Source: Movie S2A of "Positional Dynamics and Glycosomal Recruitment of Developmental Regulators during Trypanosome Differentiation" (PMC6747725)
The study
The authors examine where signalling proteins that control differentiation are located in Trypanosoma brucei as bloodstream "stumpy" forms turn into procyclic (tsetse midgut) forms, a change triggered in vitro with cis-aconitate. One of these proteins is the phosphatase TbPIP39, which promotes differentiation.

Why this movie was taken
Most of the localisation work used fixed, antibody-stained cells, so live cells were filmed to check for artefacts of that method. The parasites are pleomorphic T. brucei expressing TbPIP39 tagged at its N terminus with mNeonGreen (green, reports where TbPIP39 is). These are stumpy forms at 0 h of cis-aconitate exposure, restrained in a hydrogel but alive. Left panel: apparently transmitted light; right panel: green fluorescence of the same field. Frame interval is not stated and no clock is printed. The caption gives the bar as 20 µm, which looks too large for these cells, so treat sizes with caution.

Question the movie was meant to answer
Where in living stumpy cells is the tagged TbPIP39 signal at this time point, and how is it distributed?

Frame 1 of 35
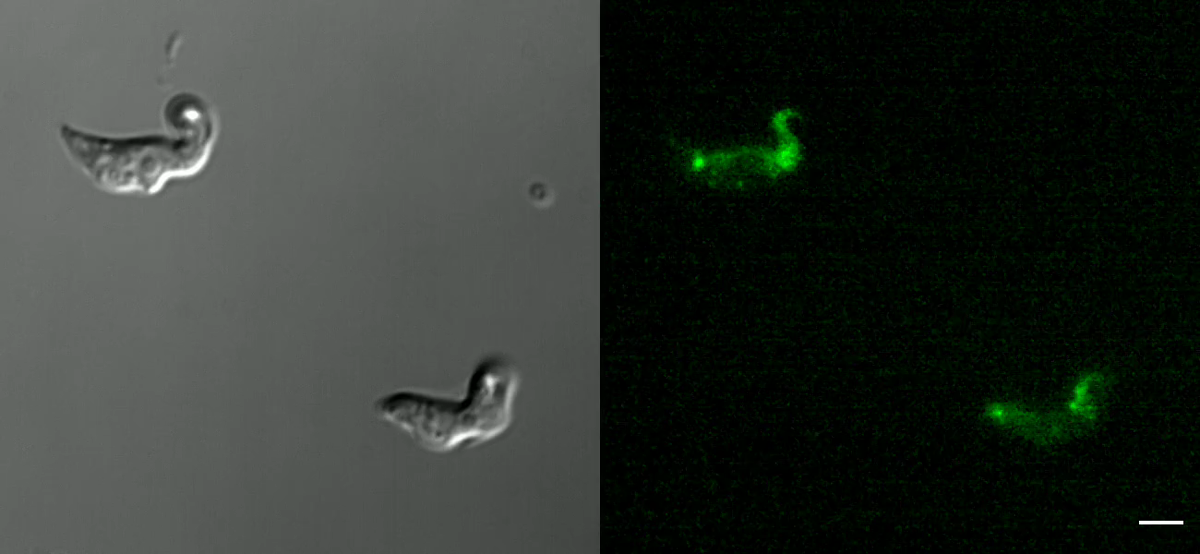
These are two stumpy trypanosomes, the non-dividing bloodstream stage prepared for uptake by tsetse. In *T. brucei*, the flagellum emerges from a pocket near the posterior end, runs attached along the body and beats toward the anterior. Earlier work shows that the phosphatase TbPTP1 holds TbPIP39 inactive in stumpy forms. Citrate or cis-aconitate relieves this block, and active TbPIP39 then drives differentiation, apparently through the glycosome (PMC3798605). TbPIP39 also carries a C-terminal glycosome-targeting signal, which the N-terminal mNeonGreen leaves free, and in procyclic forms it is glycosomal. The movie asks where the protein sits before that switch, without fixation.

At 0 h, both cells concentrate TbPIP39 in a compact focus set in from one end, by about a third of the body's straight-line length in the upper cell and a sixth in the lower, with weaker, uneven signal through the body. The opposite end is narrow and curled, so it is probably the anterior; that would put the focus in the posterior part, where the flagellar pocket lies, though no marker confirms it. Both cells also show a broader bright zone where the anterior bends, which in the upper cell runs on into a thin curl. This could be a second pool, or simply more cell thickness in focus at the fold. The fainter body signal could be cytosolic, glycosomal or partly autofluorescence, since no untagged control is shown. One frame cannot establish whether the focus is stable.

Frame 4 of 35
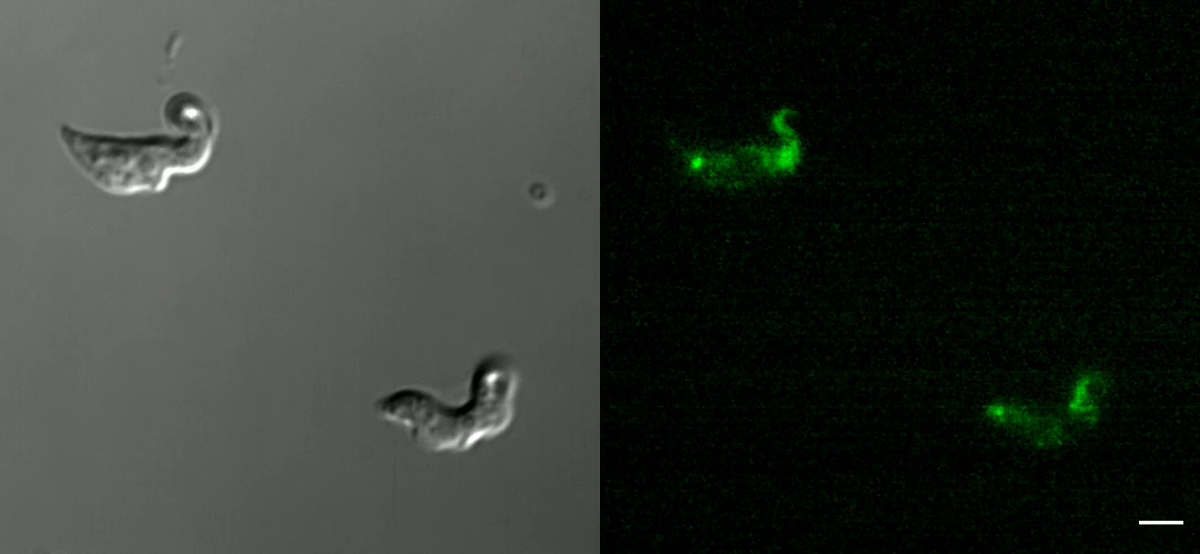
The cells are alive and working against the gel, and TbPIP39 keeps its polarised position while they do so. In both parasites the body flexes while the two ends stay put. The lower cell arches more deeply between its posterior and the anterior bend, and the step on its convex edge shifts toward that bend; the upper cell's step moves the same way but less. Beating of the attached flagellum, which pulls on the body along its length, probably drives this, although the flagellum itself is not resolved.

Through this flexing, the focus near the presumed posterior stays at the same place in each cell. A freely diffusing pool would even out, so the protein is probably held on or in a structure there, perhaps near the flagellar pocket. The zone at the anterior bend also persists, but because the fold barely changes, thickness remains a possible explanation. The weak body signal dims slightly along with the rest of the cell, probably through bleaching, so it gives no evidence of TbPIP39 moving between pools.

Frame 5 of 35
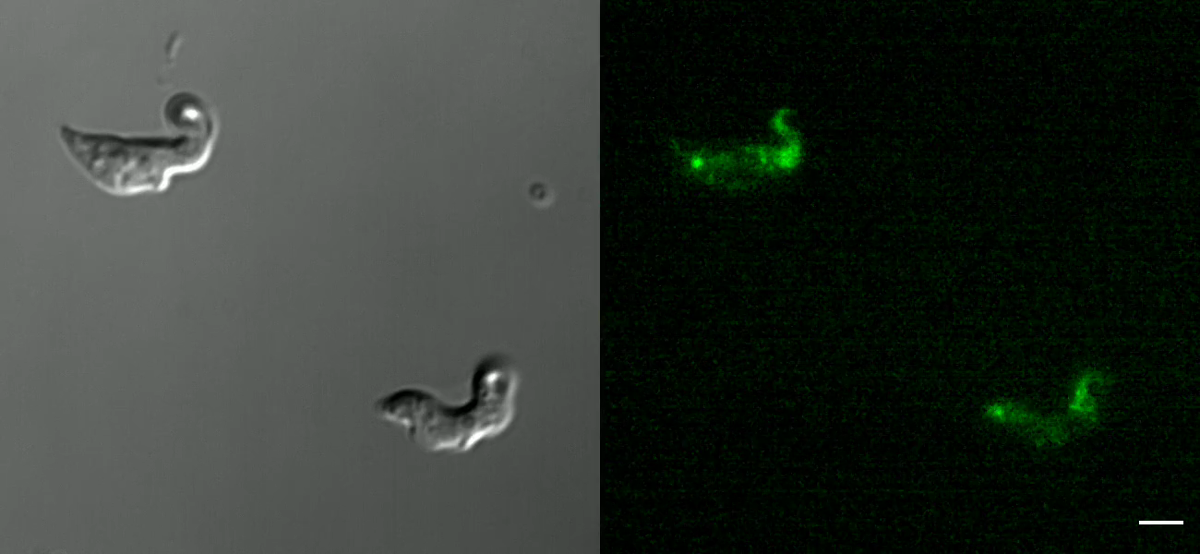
Neither parasite redistributed TbPIP39 over this interval. The posterior focus holds its place and remains compact in both cells, while their bodies make only slight adjustments against the gel. This fits the anchored pool suggested earlier, but one more quiet frame adds little to the case.

The anterior signal is more informative. In the lower cell it now traces a clearer hook along the curled end, and in the upper cell it continues into the narrow curl beyond the fold. These slender regions are as bright as or brighter than the wider mid-body, so cell thickness alone is a weaker explanation than I first suggested. Some TbPIP39 may be enriched toward the anterior, perhaps along the flagellum or nearby cortex. However, a curl standing upright in the gel could still stack signal within the focal plane, and no flagellar marker separates these possibilities. The hook's sharper outline probably reflects a small tilt or noise rather than protein moving in.

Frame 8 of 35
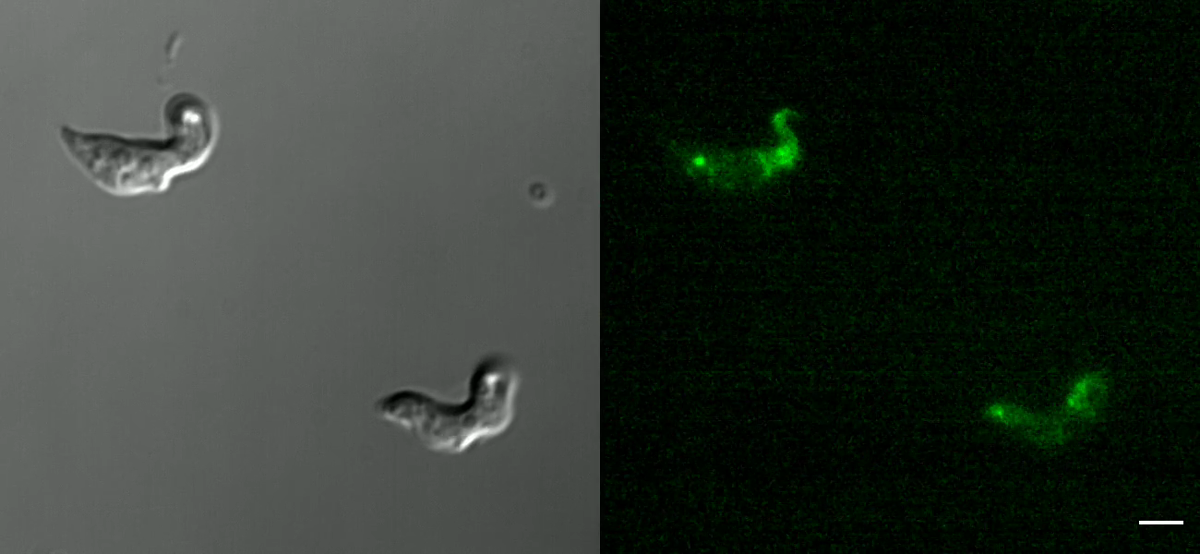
Both parasites keep TbPIP39 in the same polarised arrangement while their bodies make small movements against the gel. The concave edge of the upper cell relaxes from nearly straight to a shallow sag, probably from flagellar pulling or a slight roll, yet its posterior focus stays compact and in place. The lower cell's focus also persists, so the case for an anchored pool still holds.

The anterior pool changes shape with the cell. In the upper parasite, signal at the bend gains a short spur toward the notch in the convex edge, while the curl beyond stays bright. In the lower one, the hook broadens into a blurred patch, so its earlier sharp outline was transient and is weak evidence for a filament-like location. Tilt through the focal plane explains both changes more simply than protein transport. Anterior enrichment persists, but flagellar, cortical and internal locations remain unresolved.

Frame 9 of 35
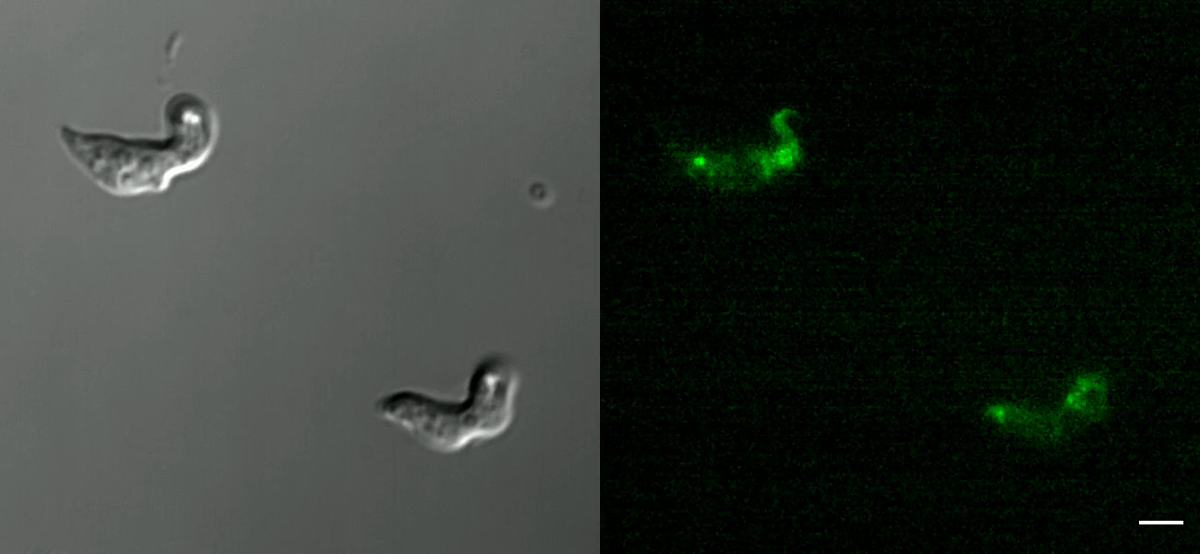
Both parasites keep TbPIP39 polarised through another quiet interval, with the posterior focus compact and in the same place and the body outlines almost unchanged. The lower cell's convex edge smooths slightly, which is probably a small flexure or roll against the gel.

In the lower cell, the anterior signal changes from a blurred patch back to an arch around a dimmer centre. The outer arm is weak, about a third brighter than the centre, but it stands clear of the background noise. Because this hook has now returned, I was too quick to discount it as transient; it may be a real distribution that drifts in and out of focus. The dim centre lies within the cell's outline, so an organelle excluding the protein or a fold partly out of focus could both produce it. An arch could also follow the cortex or attached flagellum, and its shape alone identifies neither. The upper cell's bend and curl stay bright, supporting persistent anterior enrichment rather than movement between pools.

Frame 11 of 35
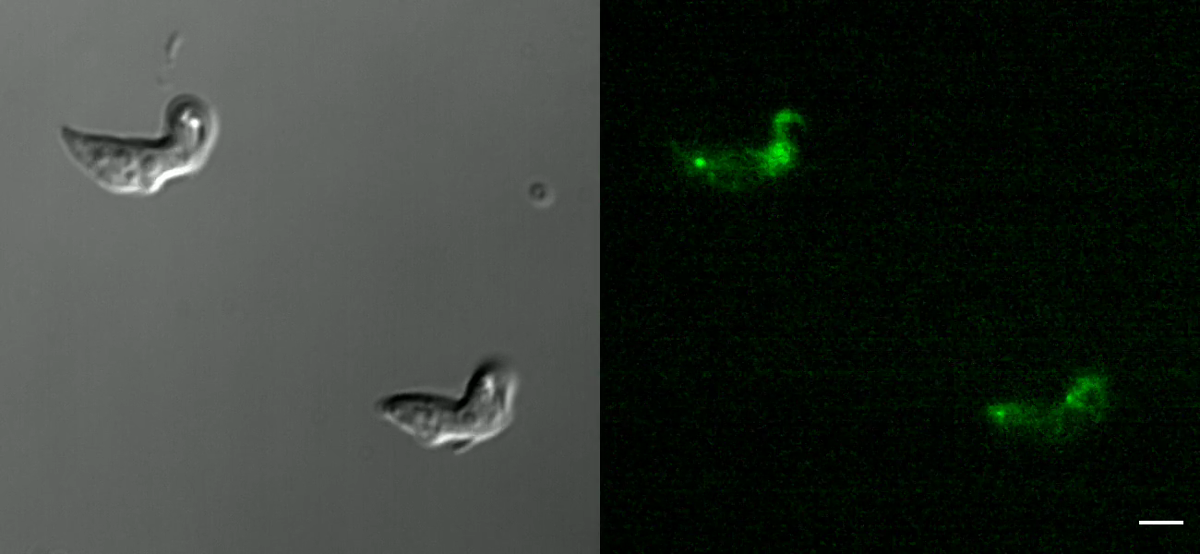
Both parasites flex against the gel, and the upper cell's anterior TbPIP39 changes shape with it. The thin S-shaped curl beyond the bend opens into a hook that reaches over toward the outer edge, while the core at the bend stays the brightest part. Over the same frames the interior of its coil changes in transmitted light and the step on its convex edge begins to slide toward the posterior. A roll or flexure of the coiled anterior explains the new shape better than protein moving along it.

Along the lower cell's convex edge, a thin sliver lifts into profile, with a gap between it and the body. It is probably the attached flagellum or the membrane ridge beside it, although a fold of the body could look similar. No TbPIP39 above the surrounding level accompanies it. If it is the flagellum, this weakens my suggestion of a flagellar pool, at least for that stretch, although faint signal could be lost in noise.

The posterior foci remain compact and in place, set inside the tip rather than at it, which fits a site near the flagellar pocket.

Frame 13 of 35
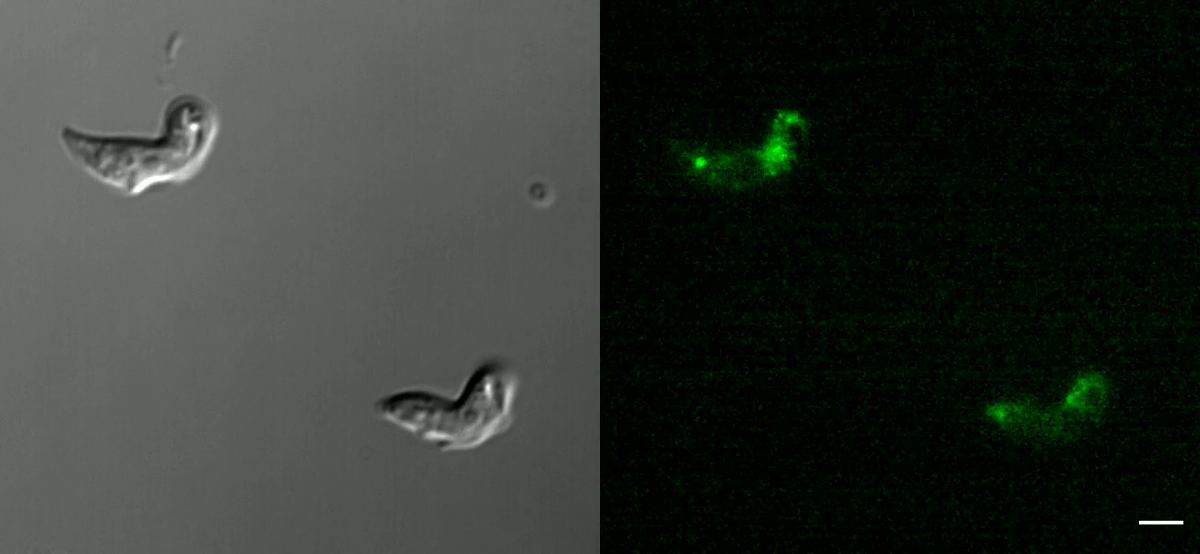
Both parasites keep flexing while TbPIP39 holds its two-ended arrangement. In the lower cell, the thin sliver does not sink away: its free end slides along the convex edge toward the posterior, still standing off the body. The step on the upper cell's convex edge travels the same way. In trypanosomes, normal flagellar waves run from the flagellum's anterior tip toward its base (PMC4752354), so these may be slow bends of the flagellum and its attached membrane, although rolling could also shift the profile. No line of TbPIP39 follows either structure.

In the upper cell, the hook sharpens and a bright spot strengthens near its top over these frames, separate from the core at the bend. It could mark a local concentration, such as clustered glycosomes, or a stretch of the coil turned along the line of sight.

The lower cell's anterior arch persists around its dim centre, which makes random noise a less likely cause, though a curled body could produce the same shape. Its posterior focus looks softer, within the usual flicker, while the upper cell's stays compact and in place, so there is no sign of TbPIP39 leaving that site.

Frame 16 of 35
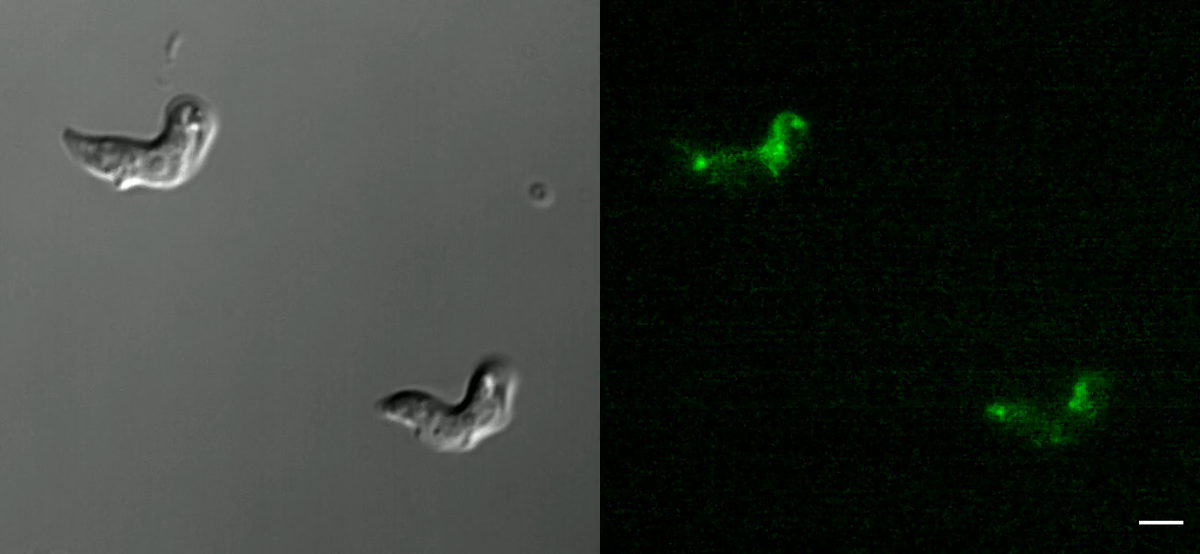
The flexing carries on along both bodies, and the anterior TbPIP39 signal changes shape while the posterior foci stay put. In the upper cell the step on the convex edge continues toward the posterior, now well past mid-body, and the edge between it and the bend fills out. This progression suits a slow bend travelling along the attached flagellum, though a rolling body could give the same profile. In the lower cell the sliver merges into the outline, a new step forms nearer the bend and the concave side deepens. Its anterior arch contracts to a dense patch on the inner side of the curl because the outer arm fades. Because the arm comes and goes with cell posture, the arch is probably a matter of tilt or focus rather than a fixed structure excluding the protein.

In the upper cell, the spot near the top of the hook persists in every frame, moving outward as the hook widens, so it is not noise, although its identity is unknown. A short spur toward the convex edge reappears at the bend. Between the two TbPIP39 sites a round body with a darker centre comes into view, probably the nucleus; the focus lies on its posterior side, as the flagellar pocket would.

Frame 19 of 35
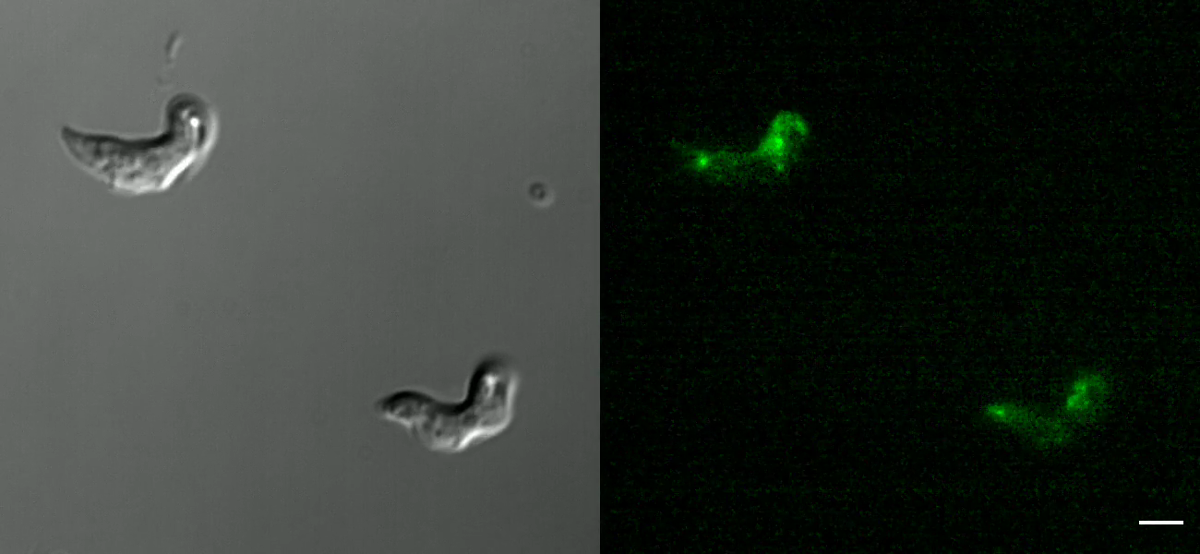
In the upper parasite one step on the convex edge gives way to another, and its TbPIP39 pattern largely survives the change in posture. The old step reaches the posterior part of the body and fades. As the body smooths into a more even crescent, a ridge inside the bend reaches the convex edge and becomes a new step close to the bend. A new bend travelling down the attached flagellum would produce this sequence, although the flagellum is not labelled and a body fold could look the same.

The posterior focus stays compact and set inside the tip. It drifts by about a third of its own width toward the anterior while the posterior tip barely moves, which could be a small roll and is no sign of dispersal. At the bend, a brighter core and the spur toward the convex edge persist in every frame, the spur shortening to a small spot. That makes noise unlikely and supports a local TbPIP39 pool, but the signal does not extend along the whole ridge, so a flagellar location gains little support.

In the lower cell, the dense anterior patch opens slightly toward an arch again as its convex edge shifts. This fits tilt or focus better than protein movement, and its posterior focus remains in place.

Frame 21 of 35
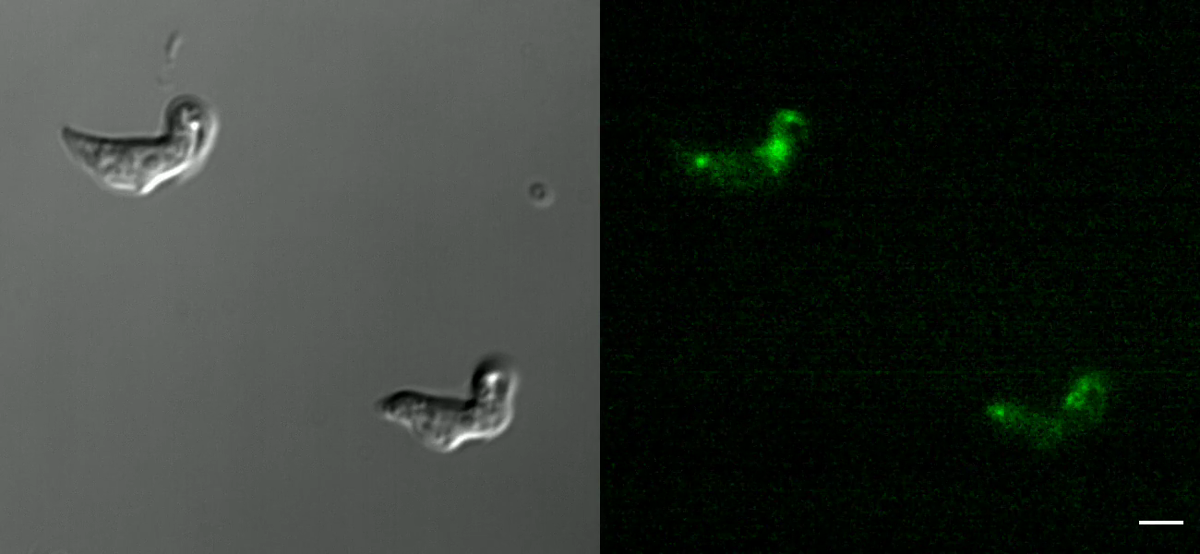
The upper parasite's new step slides toward the posterior along the convex edge, and its anterior TbPIP39 signal separates into two parts. The core at the bend becomes denser and rounder over the three frames, while the curl beyond thins from a broad patch to a hook around a dim centre, with a small bright spot near its top. The body deepens slightly and its concave edge flattens, so a change in tilt or focus as the bend travels is the likeliest cause. A shift of protein from curl to bend would look similar, but nothing is seen travelling between them.

Both cells now show an anterior hook. The shared shape probably reflects the narrow anterior end coiling on itself, which offers a simpler explanation than an organelle excluding TbPIP39. The core outlasts these changes and is brighter than the wide mid-body, supporting a local pool there, although overlap at the fold could still add signal. Both posterior foci stay in place, so that pool remains the most consistent feature.

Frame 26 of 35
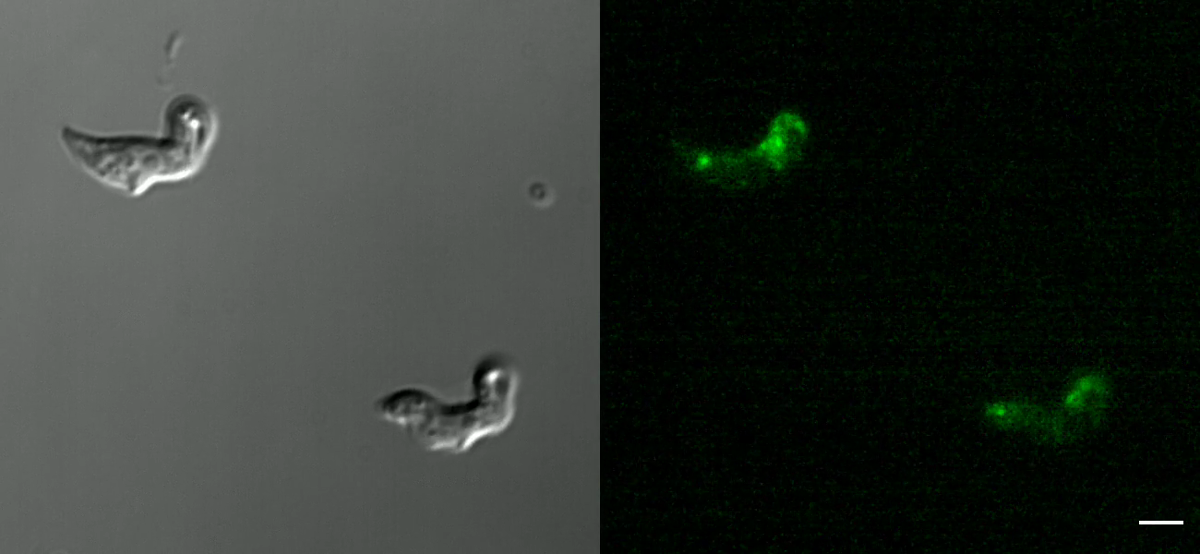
Both parasites flex again and their anterior TbPIP39 signal is reshaped as they do, while the posterior foci stay compact and in place. In the upper cell, the step on the convex edge slows and settles near mid-body, sharpening into a notch. The round core at the bend lengthens along the inner side of the curl, so core and curl form a nearly continuous band. The core stays the brightest part of it, so the two-part pattern and the band may be one uneven anterior pool seen at different tilts.

The lower cell keeps its hook at first. In the last two frames its concave side deepens and the step on its convex edge swings back toward the bend, while the outer arm of the hook fades. The dim centre does not fill in; what remains is the inner side of the curl, which shows two bright lobes. The same pairing of bending and fading occurred earlier, so posture or focus probably controls this shape, although small local movements of protein cannot be excluded.

Anterior enrichment survives every posture, but without a flagellar or organelle marker its structure remains unknown. The posterior focus is still the better-defined site, probably near the flagellar pocket.

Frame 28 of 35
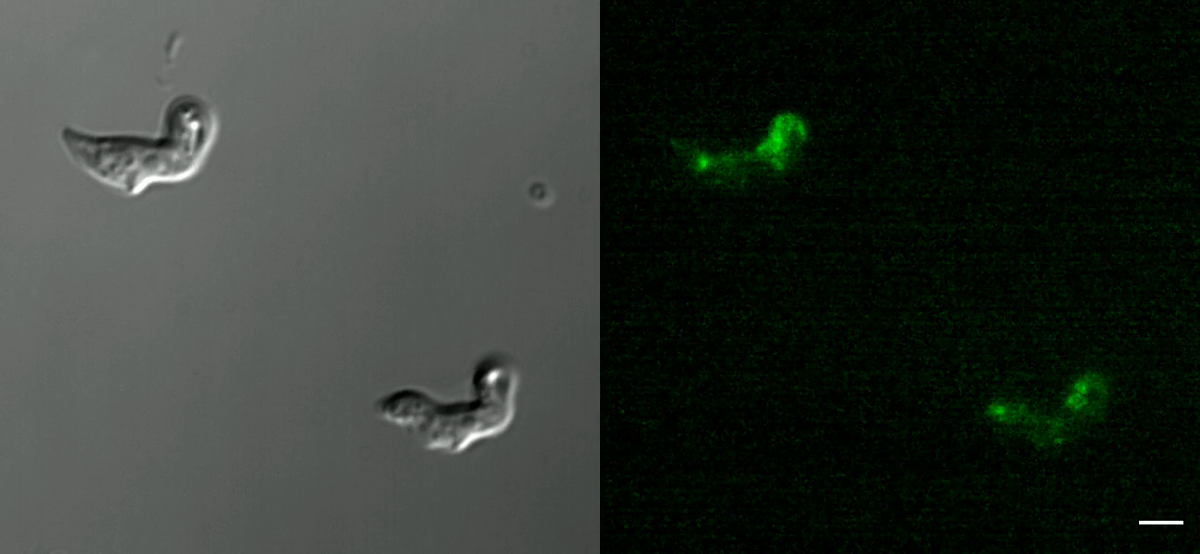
Both parasites rest almost still against the gel, and TbPIP39 stays concentrated toward their two ends. The compact posterior focus keeps its place in each cell, adding a little more support for a stable site.

In the lower cell, the two lobes on the inner side of the curl were already separate and remain so. Their balance shifts: the lobe farther along the curl becomes the brighter of the two, while the faint outer arm weakens a little more. The body outline barely moves, so a slight focal drift, a roll too small to see or local movement of protein could each change the balance. The lobes might be glycosomes or vesicles carrying TbPIP39, or two overlapping parts of the coiled end. They are clearly above the noise, but their identity is unknown.

The upper cell's bend and curl remain one continuous bright region, consistent with a single anterior pool. Nothing is seen passing between the anterior and posterior sites.

